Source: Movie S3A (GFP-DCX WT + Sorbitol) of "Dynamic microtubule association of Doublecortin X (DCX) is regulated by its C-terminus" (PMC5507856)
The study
The authors use fluorescence recovery after photobleaching (FRAP) in living cultured cells to study how doublecortin (DCX), a microtubule-associated protein, exchanges on microtubules, and whether its C-terminal region or changes in the cell's environment affect this.

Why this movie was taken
It is the hyperosmotic stress condition for the full-length protein, to be compared with untreated cells. COS-1 cells (monkey fibroblast-like, without endogenous DCX) were transfected with GFP-tagged full-length wild-type DCX (green) and exposed to 0.5 M sorbitol for 1 h before imaging. Single-channel confocal view, 63x objective, 37 °C. In the protocol, ten prebleach images are taken, a small region containing microtubule structures is bleached for 1 s at full laser power, and images then follow every 3 s for 60 s. The file has 60 frames, so how they map onto this timing is uncertain. No clock, scale bar or bleach-region outline is seen in the frames supplied.

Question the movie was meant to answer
Under hyperosmotic stress, does GFP-DCX fluorescence change in the bleached area over time, and if so how fast and how far?

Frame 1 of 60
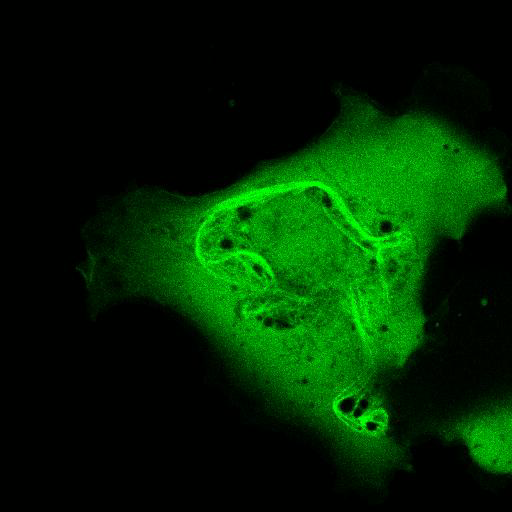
Doublecortin binds the microtubule wall in the groove between protofilaments, where it stabilises and, when abundant, bundles the polymer. In migrating neurons it is thought to support the microtubules that guide nuclear movement and process growth. COS-1 cells have no DCX of their own, so all the signal here is transfected GFP-DCX, divided between a microtubule-bound pool and a soluble pool. Individual molecules are expected to move between the two. Bleaching a small patch tests this: if dark molecules detach and fluorescent ones replace them, the patch regains signal at a rate set by unbinding, rebinding and diffusion.

After an hour in sorbitol, which draws water out and crowds the cytoplasm, this cell still holds DCX on thick, curved bundles. They arch around a smooth central area, perhaps the nucleus. DCX signal there is slightly stronger than in the cytoplasm, whereas nuclei in the paper's untreated cells are clearly darker, so the focal plane may lie above or below the nucleus. Other bundles loop around dark, DCX-free compartments, probably vacuoles or other vesicles. The bending suggests bundles constrained within the cell, a common result of DCX overexpression. A strong haze also fills the cytoplasm, so much of the protein appears unbound or on microtubules too fine to resolve. Whether sorbitol released it or expression simply exceeds the binding sites cannot be judged from one frame. No bundle shows a bleached gap, so this is probably a prebleach state.

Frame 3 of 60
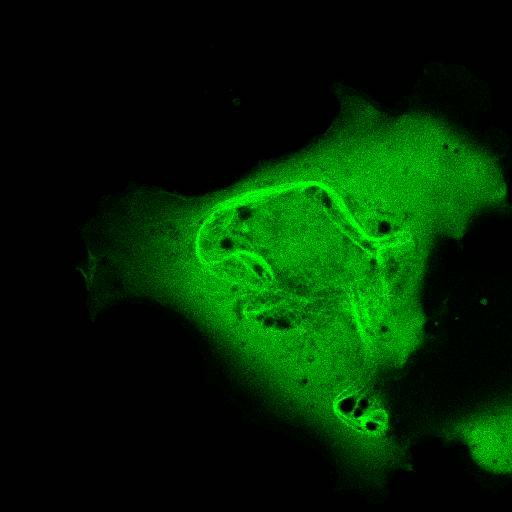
DCX stays in the same distribution over these frames: the thick perinuclear arch, the loops around the dark compartments and the cytoplasmic haze all persist with no bleached gap, so the cell still appears to be in its prebleach state. This steadiness does not mean the molecules are locked in place. If binding and unbinding balance, individual DCX molecules can swap continuously while each bundle keeps the same brightness, and only bleaching can reveal that turnover.

The bundles hold their bends, as expected of cross-linked or stabilised microtubules. The finer strands below the nucleus and the nearby dark compartments shift only slightly, probably from small organelle movements or slight focus drift. So an hour into sorbitol the cell shows no ongoing collapse of its bundles or obvious further shrinkage on this short timescale, giving a stable baseline for measuring recovery.

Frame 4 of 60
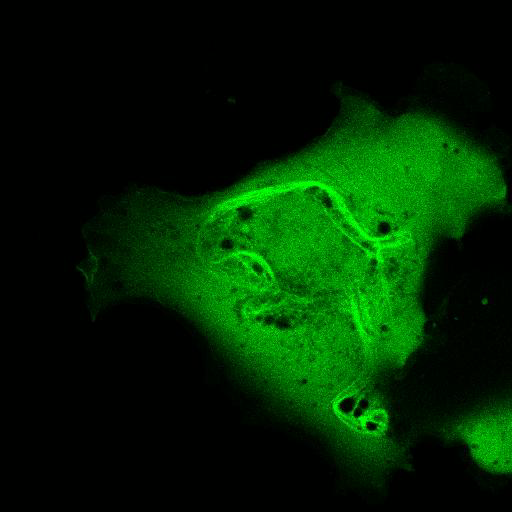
The bleach has now struck the perinuclear arch. DCX signal on the bundle's bend beside the nucleus falls to about half in one frame, leaving a faint line, while the rest of the arch and the distant bundles keep theirs. The microtubules themselves are probably intact: the flanking segments and the dark compartments beside them have not moved, and loss of GFP fluorescence confined to one region fits photobleaching better than depolymerisation or a focus change.

The cytoplasm on either side of the bend loses about a third of its signal too, in a soft-edged halo that fades with distance from the bundle. Soluble DCX was therefore bleached along with bound DCX, and the lack of a sharp edge suggests that it was already diffusing in and out of the patch during the 1 s pulse, even in a sorbitol-crowded cell. The bundle's faint residue could be incomplete bleaching or early exchange. The first refilling will mix diffusion of soluble DCX back into the halo with exchange on the bundle; once the halo has filled, slower gains should mostly report how fast bound molecules let go.

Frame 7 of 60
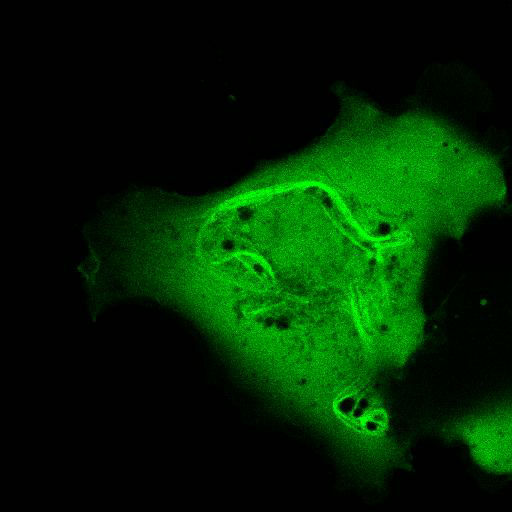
DCX is already returning to the bleached bend, and most of the early gain comes at once. The bend climbs from about half of its prebleach signal to 63% in the first frame after the bleach, then only to about 68% two frames later, and it remains clearly dimmer than the unbleached arch. The cytoplasm beside the bend refills over the same frames, so much of this first step is probably soluble DCX diffusing back into the bleached halo. The bundle also regains some contrast over that cytoplasm, so fluorescent DCX is probably taking sites vacated by bleached molecules as well. The bundle keeps its path, so the microtubules survived the pulse. At the protocol's 3 s spacing this would take about 9 s, but the file's timing is uncertain.

The bend brightens along its whole length, with no front creeping in from the bright flanks. That favours supply from the cytoplasmic pool over sliding along the lattice, though frames this far apart could miss fast sliding. The unbleached bundles do not brighten, so a focus change does not explain the gain. Whether sorbitol changes this exchange needs the untreated comparison.

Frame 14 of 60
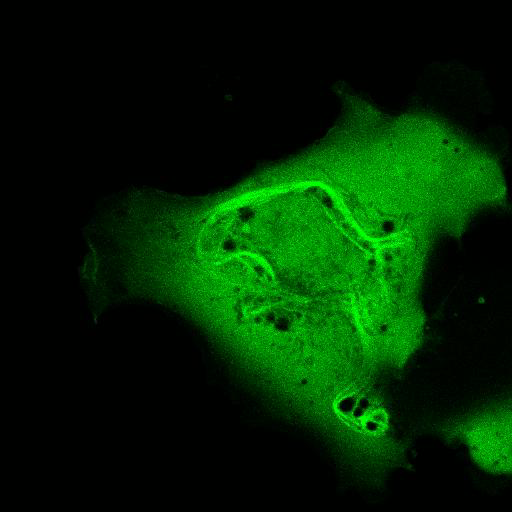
Exchange of DCX at the bleached bend has entered a slow phase. After the early jump, the bend gains only about 5% of its prebleach signal over this interval, reaching roughly 73%, but the rise is steady and the bend stays dimmer than the flanking arch. The cytoplasm outside the bend hardly changes over the same frames, so this slower gain probably reflects bound, bleached molecules letting go and fluorescent ones taking their sites. A fast step followed by a slow climb fits quick refilling of the soluble pool, then slower turnover on the bundle. The unbleached arch keeps its signal, so bleaching by the imaging itself takes little away.

The arch keeps its path, so DCX turnover coexists with a mechanically stable bundle. The region below the nucleus is less settled: the largest dark compartment becomes rounder, its neighbour shifts away from it, and faint strands extend across toward the vertical bundle, whose own strands keep their spacing. Organelle motion probably contributes, though a slight focus change could also bring fine strands into view. Sorbitol has therefore not frozen this cytoplasm.

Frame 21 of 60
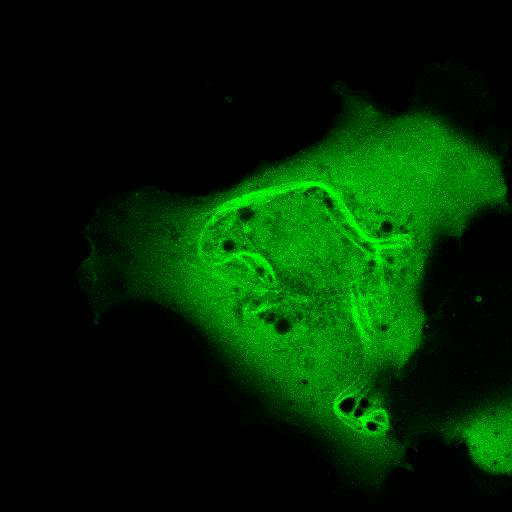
DCX is still returning to the bleached bend. Its signal climbs slowly but steadily from about 73% to 78% of the prebleach level while the unbleached arch stays level, so bound, bleached molecules are still being replaced. The gain is slowing, and the bend remains dimmer than before the bleach.

The cytoplasm is active around the arch. Two small DCX-free compartments near the cell edge run inward one after the other along nearly the same route: the first sets off in the middle of the interval, the second two frames later, and each covers most of the distance in about three frames before small compartments gather at the end of the arch. Such fast, directed runs suggest motor transport, probably by dynein along microtubules too fine to resolve. DCX restrains dynein-driven retrograde transport in neurons (PMC9799976), but neither it nor sorbitol has stopped traffic here. As they arrive, the upper of the two forked strands at the arch's end swings toward its partner, so the organelles may push or pull it.

Below the nucleus the vertical bundle keeps its parallel strands at the same spacing, while the faint cross-strand fades.

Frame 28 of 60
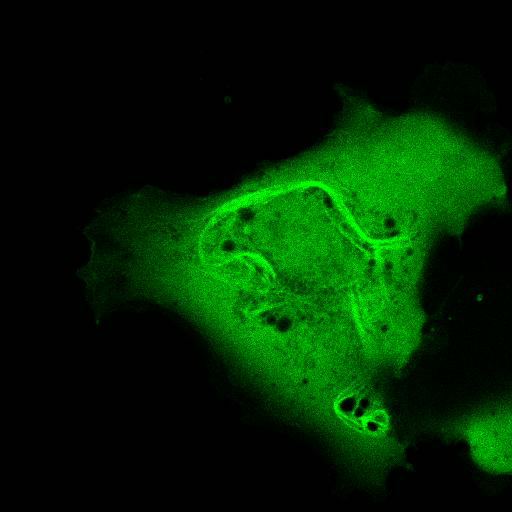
DCX on the bleached bend now comes close to a plateau, at about 79% of its prebleach signal, with gains no larger than flicker from frame to frame. The unbleached arch has kept its signal, so the missing fifth is not explained by bleaching during imaging. Some DCX on this bundle probably exchanges too slowly to be replaced yet, though bundle movement could add to the shortfall. The bend itself creeps slightly toward the nucleus while the rest of the arch holds its curve.

Organelles keep moving around the arch's end, farther along from the bend. Its two forked strands, already close together, stay so. A small DCX-free compartment slides in between the bundle and the neighbouring large one, appearing elongated there, as the large one shifts slightly away. Another small compartment appears on the bundle's opposite side, having moved there or risen into focus. Organelles pushing or being pulled along these loose ends may help bend them.

By contrast, the compartments encircled by DCX-coated bundles near the cell's lower edge hardly move. The bundles may act as a cage, though large vacuoles could also simply be slow to move.

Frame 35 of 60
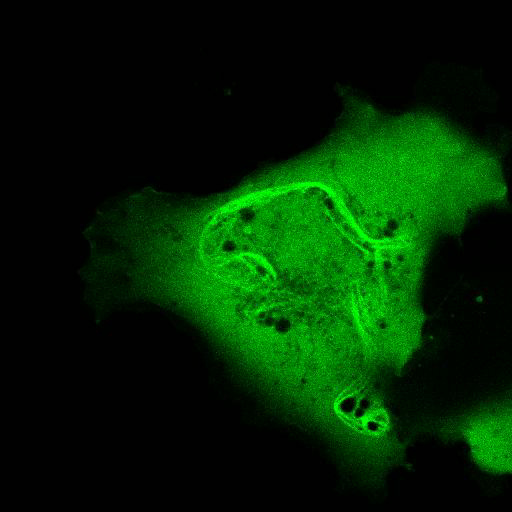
DCX on the bleached bend gains almost nothing more, staying near 80% of its prebleach signal. The fast and medium parts of the exchange are therefore largely over, but recovery is incomplete, and a slowly exchanging fraction probably remains on the bundle. The bend continues its slow drift toward the nucleus.

The faster motion is again in the organelles around the arch. Near the arch's end, the small elongated compartment becomes rounder and sits against its larger neighbour. It may have relaxed after being squeezed or pulled, or turned relative to the focal plane; the two stay distinct, so nothing shows fusion. On the bundle's other side, a small compartment creeps inward, then moves farther in the last two frames toward the branch running below the arch. This pattern fits intermittent motor pulling, although a passive push is possible.

Below the nucleus, the smallest of the clustered compartments becomes more distinct beside its larger neighbours, by turning, moving or entering focus, while the vertical bundle's strands keep their spacing. The caged vacuoles also stay put.

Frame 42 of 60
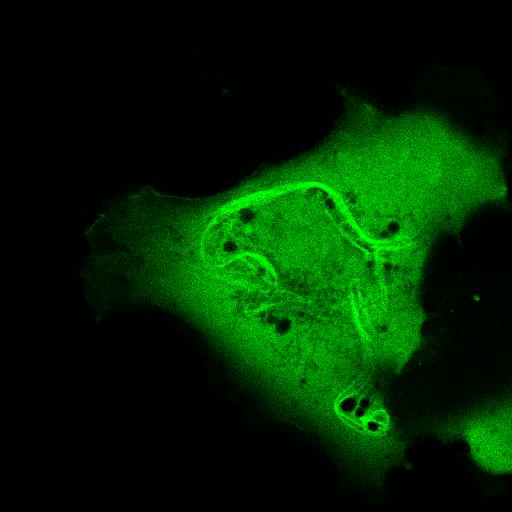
DCX at the bleached bend holds at about 81% of its prebleach signal, so binding and release appear close to balanced apart from a very slow further gain. The bend keeps its shape but continues to creep toward the nucleus.

Organelle traffic continues around it. The small compartment that was moving inward below the arch quickly comes up against a neighbour, then becomes hard to separate from it. It is faintly distinct again at the end, so this looks like contact or a focal change rather than fusion. By the arch's end, the small compartment separates slightly from its larger partner and both then stay nearly still. A new one becomes visible outside the arch midway through, by arriving or rising into focus.

The DCX-coated strands at the arch's end form a narrow loop with a rounded tip, but the distance between them barely changes, so only their loose ends are being reshaped. In the far lamella, the margin on one flank brightens while the bright fold at its tip, already fading, is lost. These opposite local changes suggest edge ruffling or retraction, since the caged bundles stay equally sharp.

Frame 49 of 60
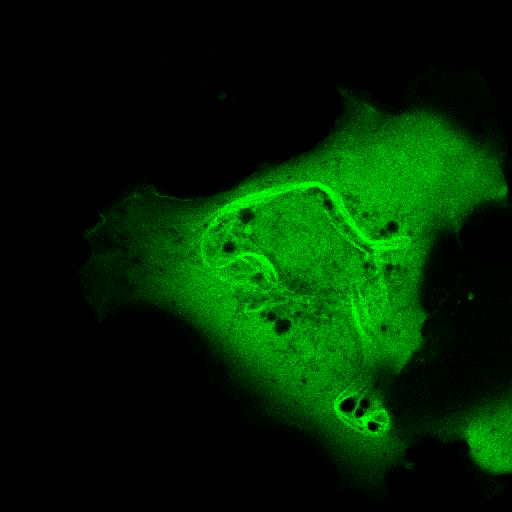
DCX at the bleached bend holds at about 81% of its prebleach signal with no change beyond flicker, so its exchange appears balanced while the shortfall persists. The bend edges a little farther toward the nucleus.

The microtubules at the arch's far end show a rounded loop early in the interval, which becomes less distinct later. The two DCX-coated strands keep nearly the same spacing, so their tips probably bend or tilt under small local forces; nothing shows them zippering together. The vertical bundle below the nucleus also stays split into separate strands.

A small DCX-free compartment is clear outside the arch midway through. Another, lying against the curved bundle on the opposite side, slips a short way off it and becomes more distinct. A compact DCX-rich spot beside a vacuole inside the arch keeps its place and brightness, as it has since the start; it could be a bundle turned end-on or a small cluster of protein. The lamella's flank margin brightens further early on, probably from ruffling, while other bundles stay equally sharp.

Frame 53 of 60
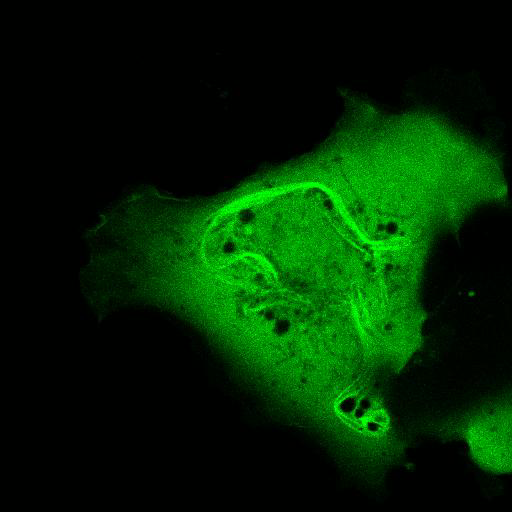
DCX at the bleached bend stays at about 81% of its prebleach signal, with no change beyond flicker, so binding and release still look balanced on a bundle that holds its curve, and the part not replaced earlier has not returned.

The microtubules at the arch's far end change only at their tip, which varies from frame to frame between a rounded loop and a ragged end, while the paired strands keep nearly the same spacing. Just outside them, the small compartment beside the large vacuole shifts, becoming rounder and more distinct, while another small one stays visible on the vacuole's opposite side. Local organelle movement could be nudging the strands, but no single push can be identified.

Below the nucleus, fine DCX-coated strands and those fanning up from the vacuole cage toward the vertical bundle remain visible with little change, suggesting that the cage is part of the wider microtubule network. The far lamella's margin also stays as it was, so nothing here points to new microtubule growth or DCX binding.

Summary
In this sorbitol-treated COS-1 cell, GFP-DCX divides between thick, curved microtubule bundles and a large cytoplasmic pool. Frames 1–3 are the prebleach state. By frame 4 the bend of the perinuclear arch had lost about half of its signal and the cytoplasm beside it about a third. The bundle's path and neighbours persisted, so the microtubules probably survived while bound and soluble DCX were bleached. Fluorescence returned in two phases: a jump to about 63% of the prebleach level in one frame and 68% by frame 7, largely alongside refilling of the cytoplasm, then a slower climb to 73% at frame 14 and 78% at frame 21. It levelled off near 80%. The slow phase is probably bleached DCX letting go of the bundle and being replaced.

The bend crept toward the nucleus, loose strand tips changed shape, two small DCX-free compartments ran inward from the cell edge, and the lamella's margin changed. Sorbitol had therefore not frozen the cell. Timing is uncertain: the file holds 3 prebleach and 50 later images, and its last seven frames repeat frame 53, which does not match the protocol.

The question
Largely answered for this cell. GFP-DCX fluorescence does change: about a third of the lost signal is back by frame 7, just under half by frame 14 and about 60% by the end. Recovery is incomplete. Unbleached bundles kept 97–100% of their signal and the whole cell lost only about 3%, so imaging bleaching and the bleached share of the pool explain little of it. Slowly exchanging DCX is the likeliest reason, though bundle movement could contribute. Two of the paper's untreated wild-type cells, measured on the bleached bundle in the same way, regained about 70% of the loss in the first frame and about 90% by frame 14. DCX on this bundle thus recovered more slowly and less fully, consistent with sorbitol slowing exchange. It is one treated cell, its bundle is thick and its bleach deeper, so the difference cannot be pinned on sorbitol. A half-time in seconds needs confirmed timing.

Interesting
1. Below the nucleus, the largest dark compartment in frame 1 can be followed as it becomes rounder by about frame 14 and roughly a quarter larger in outline by frame 21. Its neighbour stays separate, so fusion of the two is not supported. This could be vacuole swelling during osmotic adaptation, turning, or a focus change. Confidence is moderate for rounding, low for swelling. Test with z-stacks and endosome, lysosome or fluid-phase markers, with and without sorbitol.

2. DCX-coated bundles loop around vacuoles near the lower cell edge, which hardly move while other compartments shift. The loops may trap them. I am confident of the association, less so of trapping. Test by tracking vacuoles before and after nocodazole, if these stabilised bundles depolymerise, or by laser-cutting a loop.

3. The bleached bend moves steadily toward the nucleus, by roughly one bundle width between frames 1 and 53, while the vacuole cage barely moves. Bundle relaxation, motor pulling or local shrinkage could do this, and bleach damage is not excluded. Confidence is high that it moves, low for the cause. Test by tracking bundles and cell outline in unbleached cells, with dynein or myosin inhibited.

